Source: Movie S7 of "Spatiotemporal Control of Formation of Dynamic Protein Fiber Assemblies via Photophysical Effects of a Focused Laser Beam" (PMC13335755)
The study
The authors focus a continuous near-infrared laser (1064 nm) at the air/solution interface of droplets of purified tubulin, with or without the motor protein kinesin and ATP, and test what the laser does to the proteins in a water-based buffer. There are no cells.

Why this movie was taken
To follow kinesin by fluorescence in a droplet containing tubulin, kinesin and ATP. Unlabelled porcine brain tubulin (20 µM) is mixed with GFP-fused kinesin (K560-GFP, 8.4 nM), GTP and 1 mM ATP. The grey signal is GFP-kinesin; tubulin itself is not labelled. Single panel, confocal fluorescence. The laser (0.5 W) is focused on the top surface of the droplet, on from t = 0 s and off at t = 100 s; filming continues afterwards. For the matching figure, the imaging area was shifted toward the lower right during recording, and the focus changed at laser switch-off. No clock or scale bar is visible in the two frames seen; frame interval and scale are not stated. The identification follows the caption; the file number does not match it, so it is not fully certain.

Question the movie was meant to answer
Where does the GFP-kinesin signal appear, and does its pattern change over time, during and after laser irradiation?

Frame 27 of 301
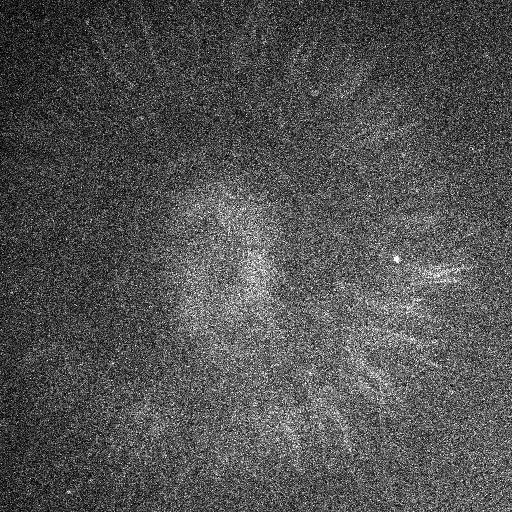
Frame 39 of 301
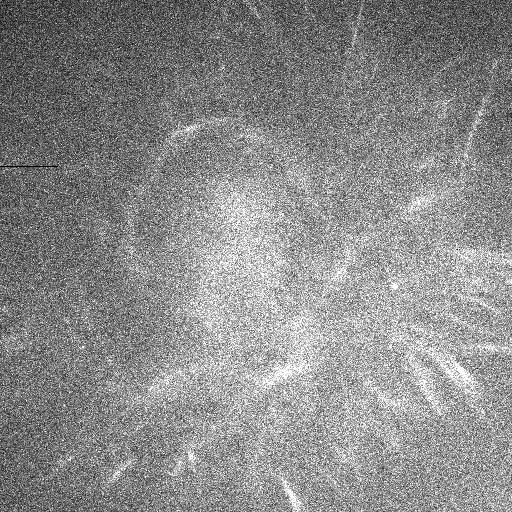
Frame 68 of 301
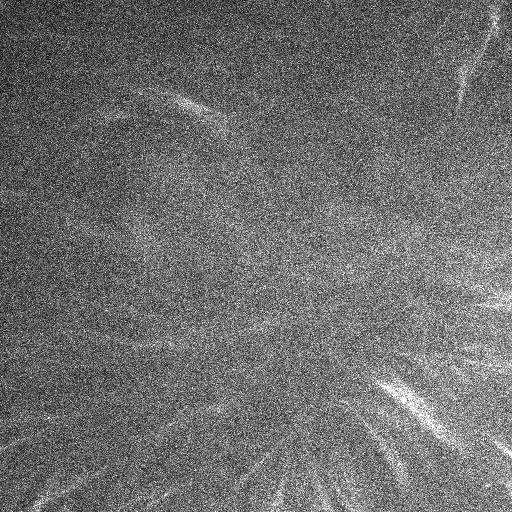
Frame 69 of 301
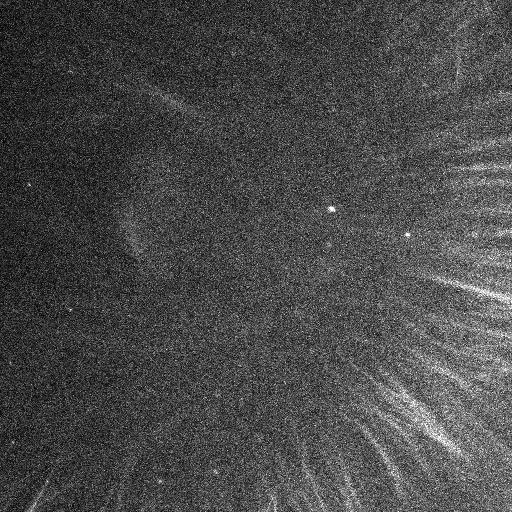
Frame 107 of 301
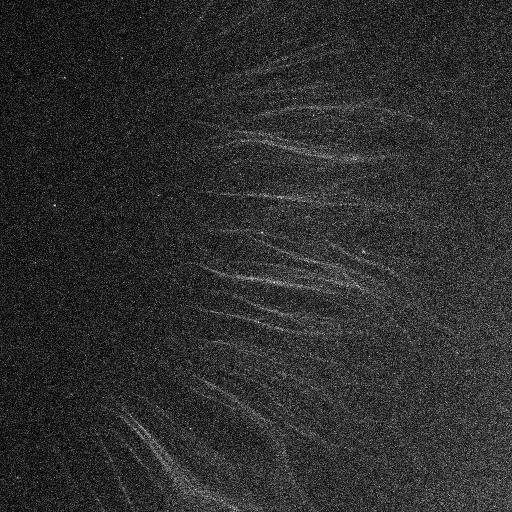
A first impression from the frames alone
Early outward kinesin spread and late outward filament advance seem to need opposite filament polarity. Seen: the fringe spreads outward early, and bundle ends later advance outward relative to free specks. Established: kinesin-1 walks to plus ends, whereas surface-held kinesin pushes microtubules with the minus end leading. Inference: outward walking needs plus ends outside, but outward gliding needs minus ends outside. Possible resolutions are mixed polarity with sorting, flow dominating one phase, the early spread also being gliding, or bundles flipping role when motors become anchored.

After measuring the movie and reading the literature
Outward fibre motion, no proven polarity conflict
In the few laser-formed fibre bundles that could be followed (one early, two late), both the inner and the outer ends of the kinesin signal moved outward at similar slow speeds, so the movie does not require filaments of opposite direction in the two phases, although no polarity was measured and the early evidence is a single bundle.

The tests that would decide this could not be run: no movie marks microtubule polarity, tubulin is unlabelled in this one, and single motors cannot be followed at about 6 s per frame. One test that was run, texture correlation, went against early filament movement: it finds 0-2 px for well-correlated early pairs. The same test also misses most of the plain late motion, so I do not count it for either side.

The first reader argued that early outward kinesin spread and late outward filament advance need opposite polarity. Kinesin-1 walks to plus ends, and held kinesin pushes a filament minus end first; both are established. The conflict needs the early spread to be walking on filaments that stay in place.

Both motions are real. The fringe peak moves from 152 to 240 px from the core over frames 21-30, while one speck near the fringe stays put. Later bundles advance at inner as well as outer ends, in 2 of 2 strips: 2.4 and 2.8 px per frame over frames 73-100, and 3.3 and 2.9 over frames 73-88. At about 0.35 µm per pixel, this is near 0.17 µm/s.

In the early phase one bundle could be followed. Its inner end moved from 7 to 29 px and its outer end from 40 to 71 px past the speck, about 3 px per frame at each end. That matches the late speed. But the outer end moved first and then stalled while the inner end caught up, which signal moving along a fixed filament, or growth with loss behind, could also give. I therefore put early translation at 0.55 and the first reader's conflict at 0.2. Late translation is firmer, 0.8. The reference itself is uncertain by about 0.6 px per frame, and frames 32-52 have none.

Motor activity is the likely cause: by eye, fibres disperse with ATP (S9) and not without (S8), one movie each, at a side interface. Whether kinesin is held on the interface or slides filaments past one another is untested.

So the claim that opposite polarity seems needed is not supported, though it is not excluded either. The paper already describes outward translational motion of the fibres in this movie, lasting to 1500 s, with bundling (Fig 3). It is the only paper opened. What remains is a set of speeds from three bundles, of small interest.

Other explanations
1. Early kinesin signal moving along stationary filaments, then late translation (first reader's conflict): 0.2. For: tubulin unlabelled; zero-lag early correlation; outer end of the early bundle stalls while the inner end retreats outward; early band speed of the order of kinesin walking (established speeds). Against: net motion of both bundle ends at the late speed (n = 1); unlabelled aggregate expands in Fig 3a, at a different laser power.
2. Polymer growth outward with loss of polymer or kinesin at the inner end: 0.15. For: uneven ends, some lengthening. Against: no expansion without ATP in S8 (side interface) or in Fig 3a after laser-off.
3. Flow or elastic release: 0.1 as the main early cause. For: the paper reports elastic deformation and refocus at laser-off. Against: one speck stays while the fringe passes, but a speck stuck to the interface would not report flow in solution.
4. Sliding and sorting between filaments: not separable from gliding here.
5. Stage shift, refocus, gain: present; rejected for net late motion because it is speck-referenced, but refocus may add to frames 18-24.

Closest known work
PMC13335755 (source; the only paper opened): same movie, outward translational fibre motion and bundling with ATP already reported. Left as new: only speck-referenced speeds and the both-ends tracking in three bundles.
Seen as search abstracts, not opened: PMC3108588 (kinesin gliding on casein-treated surfaces, about 0.87-0.97 µm/s; same principle, faster, on glass); PMC6510761 (surface-adhered kinesin moving filaments; not radial); PMC11268426 (extensile bundles with kinesin-14; different motor, depletion bundling); PMC10014072 (motor speed and processivity shape assemblies). Five searches gave no laser-formed radial array with measured polarity; they cover titles and abstracts only.

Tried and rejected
Went against my reading: early polar correlation peaks at 0-2 px for well-correlated pairs, with a 0 px peak also in the wider-lag profiles except 24-31 (8 px); early outer end stalls after frame 25; sector inner edge hardly moves early; late regional texture correlation gives only about 0-1.8 px/frame relative to specks. In the late phase, used as positive control, the same correlation peaks at 0-4 px over 6 frames where ends move about 15 px, so I treat it as insensitive along long fibres, not as a negative result; its synthetic 20 px shift was recovered but does not test that failure.
Failed: whole-frame drift correlation before frame 72; core centroid fit (crashed); strip 2 after frame 88 and strip 1 at frame 79. S11-S13 fluorescence too diffuse to compare kinesin with fibres. S8 and S9 were viewed, not measured.

